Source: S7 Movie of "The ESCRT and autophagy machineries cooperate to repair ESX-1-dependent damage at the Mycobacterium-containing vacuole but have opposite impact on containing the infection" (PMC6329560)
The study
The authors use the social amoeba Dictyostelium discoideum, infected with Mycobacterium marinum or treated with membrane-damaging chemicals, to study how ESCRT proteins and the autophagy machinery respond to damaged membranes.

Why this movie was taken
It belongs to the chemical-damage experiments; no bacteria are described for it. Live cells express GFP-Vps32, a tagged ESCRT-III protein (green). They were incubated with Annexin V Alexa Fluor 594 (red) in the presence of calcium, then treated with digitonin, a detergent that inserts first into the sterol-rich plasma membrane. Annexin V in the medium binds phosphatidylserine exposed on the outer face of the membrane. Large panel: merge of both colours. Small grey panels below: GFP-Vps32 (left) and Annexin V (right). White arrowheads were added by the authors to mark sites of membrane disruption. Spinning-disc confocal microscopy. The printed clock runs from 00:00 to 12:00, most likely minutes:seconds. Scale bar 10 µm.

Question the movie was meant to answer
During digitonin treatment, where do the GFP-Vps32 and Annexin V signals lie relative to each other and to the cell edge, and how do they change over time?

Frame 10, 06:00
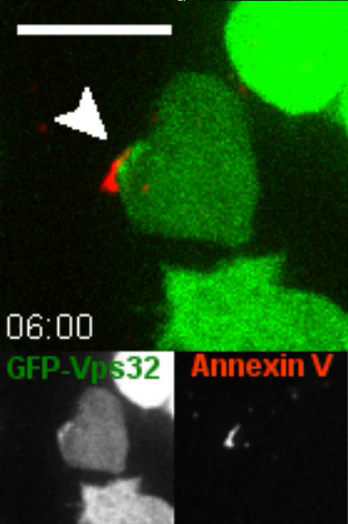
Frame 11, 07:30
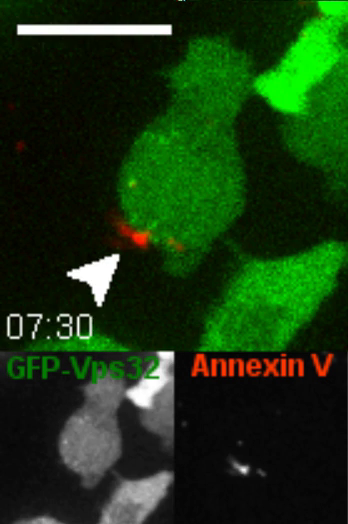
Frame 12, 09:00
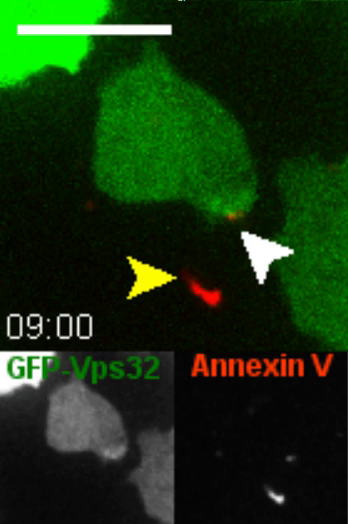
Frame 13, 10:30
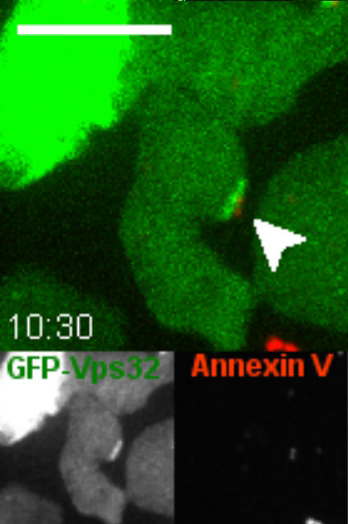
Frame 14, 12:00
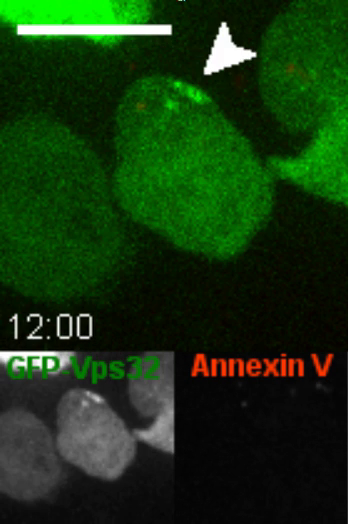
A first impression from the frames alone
ESCRT-III assembly is strongest when exposed phosphatidylserine is almost gone. Seen: the large Annexin V knob at 06:00 sits over a moderate Vps32 band. At 10:30 two dim Annexin V spots sit beside the sharpest and brightest band. At 12:00 a Vps32 arc remains with no adjacent Annexin V. Inference: Vps32 may respond to something other than the amount of labelled lipid, such as local calcium, remaining pores, membrane tension, or the freshly cut edge left after the knob departs. The knob could be an already isolated product, with active repair continuing at the scar. Alternatives are label leaving the focal plane, masking of phosphatidylserine, or a fresh digitonin lesion with little bound Annexin V.

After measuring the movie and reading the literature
Repair protein scar brightens after damaged membrane leaves
In the single followed wound of one detergent-treated amoeba, the repair protein Vps32 was brightest just after the cell had shed the labelled damaged membrane, at the Vps32 "scar" that the source paper already shows.

Everything about the Annexin V-Vps32 relation here rests on one wound in one cell (1 of 1). No second wound could be followed in S7, and the one other movie opened has no Annexin V. What triggers the late Vps32 rise cannot be tested on these files.

Digitonin damages the amoeba's plasma membrane. Annexin V marks lipid exposed outside; GFP-Vps32 marks ESCRT-III repair machinery inside. The first reader noted that Vps32 is strongest when little Annexin V is left.

The pixels agree. Vps32 excess at the wound from 01:30 to 12:00 is 3, 27, 87, 70, 15, 41, 317, 175; the last two stay largest in 9 of 9 settings. Annexin V there falls from 84 to 8 thousand between 06:00 and 09:00 and is at background at 12:00.

The label does not vanish: it leaves. The knob measures 92.8 and 77.0 thousand while attached and 84.7 thousand when free (saturated). Two small spots at the wound stay near 13 thousand from 07:30 to 10:30 while Vps32 jumps. So in this wound Vps32 amount did not follow Annexin V amount.

Several measurements weaken a stronger claim. Vps32 dips at 07:30 without a matching Annexin V change. The correlation is not significant. Some early control discs exceed the wound value. The cell edge is wider at 10:30 than in neighbouring frames, so part of the peak may be view; at 12:00 the edge is normal and Vps32 is still high. The paper's population curves peak near 4-5 min, earlier than here, and its text says most crescents carried Annexin V.

The ordinary account is that Vps32 persists and grows on retained membrane while detergent continues. In S4 the Vps32 signal rises until about 12 min, with no such rise in Tsg101 or Atg8, and 30 of 38 linked foci peaked at least a minute after appearing. A fresh lesion is the main rival, especially at 12:00. Calcium is disfavoured by the EGTA test.

The source already shows the event. Fig 5B prints this cell at 06:00, 09:00 and 10:30, and the legend names release and a GFP-Vps32 "scar". In human cells, annexin plugs are shed after ESCRT-III arrives; large worm wounds keep VPS-32 for hours. What is left as new is one number from one wound.

Verdict: true observation, partly supported interpretation, already in the source as the scar.

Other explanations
1) Fresh or repeated digitonin lesion at or near the old wound (about 20%). For: no washout is described, foci keep appearing in S4, and extra interior puncta with no red are seen at 12:00. Against: at 10:30 the band lies against two red spots matching those of 07:30 and 09:00 in intensity.

2) Focus, tilt or cell turning (about 13%). For: Vps32 dips at 07:30; the edge is wider at 10:30 (13 px vs 7.5-9), so a sloping edge could stack more signal, though close neighbours left only 33 usable rays. Against: at 12:00 edge width is 9 px and Vps32 is still twice any pre-shedding value; cytosol brightness stays at 92-117. It could explain the missing red at 12:00.

3) Wrong cell or wound (about 4%). For: 90 s gaps, recentred crop. Against: knob and neighbours carry through to 10:30. 12:00 rests on the authors' arrowhead.

4) Display artefact, bleaching or bleed-through (under 2%). Red saturates in the knob. Bleaching cannot dim the cell's label while the free knob stays bright. Vps32 foci are unclipped.

5) Calcium-driven late recruitment (about 1%). EGTA did not change GFP-Vps32 recruitment in digitonin. Laser wounds in Dictyostelium differ: Vps4 and PefA accumulation there needed calcium.

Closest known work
Nearest: PMC6329560 (source, opened). Same cell, shedding and Vps32 scar. Left as new: only the measured late maximum in one wound.

PMC13374510 (opened): human cells; annexin plugs form first, CHMP2B comes about 40 s later at the base, and the plug is shed after ESCRT-III recruitment. Same order of events. Differs: wild-type ESCRT-III is transient and the seal is called scarless; here Vps32 is still present 3 min after the release frame.

PMC13762749 (opened): C. elegans epidermis; large wounds build a long-lived VPS-32 assembly. Same persistence; differs in organism and wound size.

PMC7226253 (opened): Dictyostelium laser wounds recruit Vps4 and PefA with calcium; ESCRT is not essential for sealing. Differs in insult.

PMC10181826 (opened): no passage matching digitonin or Annexin. PMC4333728: could not be opened. PMC6491720 and PMC5501695: search results only.

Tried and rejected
Automatic segmentation merged neighbours; replaced by hand-placed wound discs with same-cell controls. First scale-bar reading used the wrong rows; redone. An inverse Vps32-Annexin V correlation is not significant. A search for other wounds in S7 gave no usable second case; high ratios there come from saturated neighbours. The first S4 sums included labels and saturated cells; masked version used, which blanks one defocused Vps4 frame. S4 focus linking is approximate and its lags are not compared statistically. Bleed-through, clipping and bleaching considered and rejected.

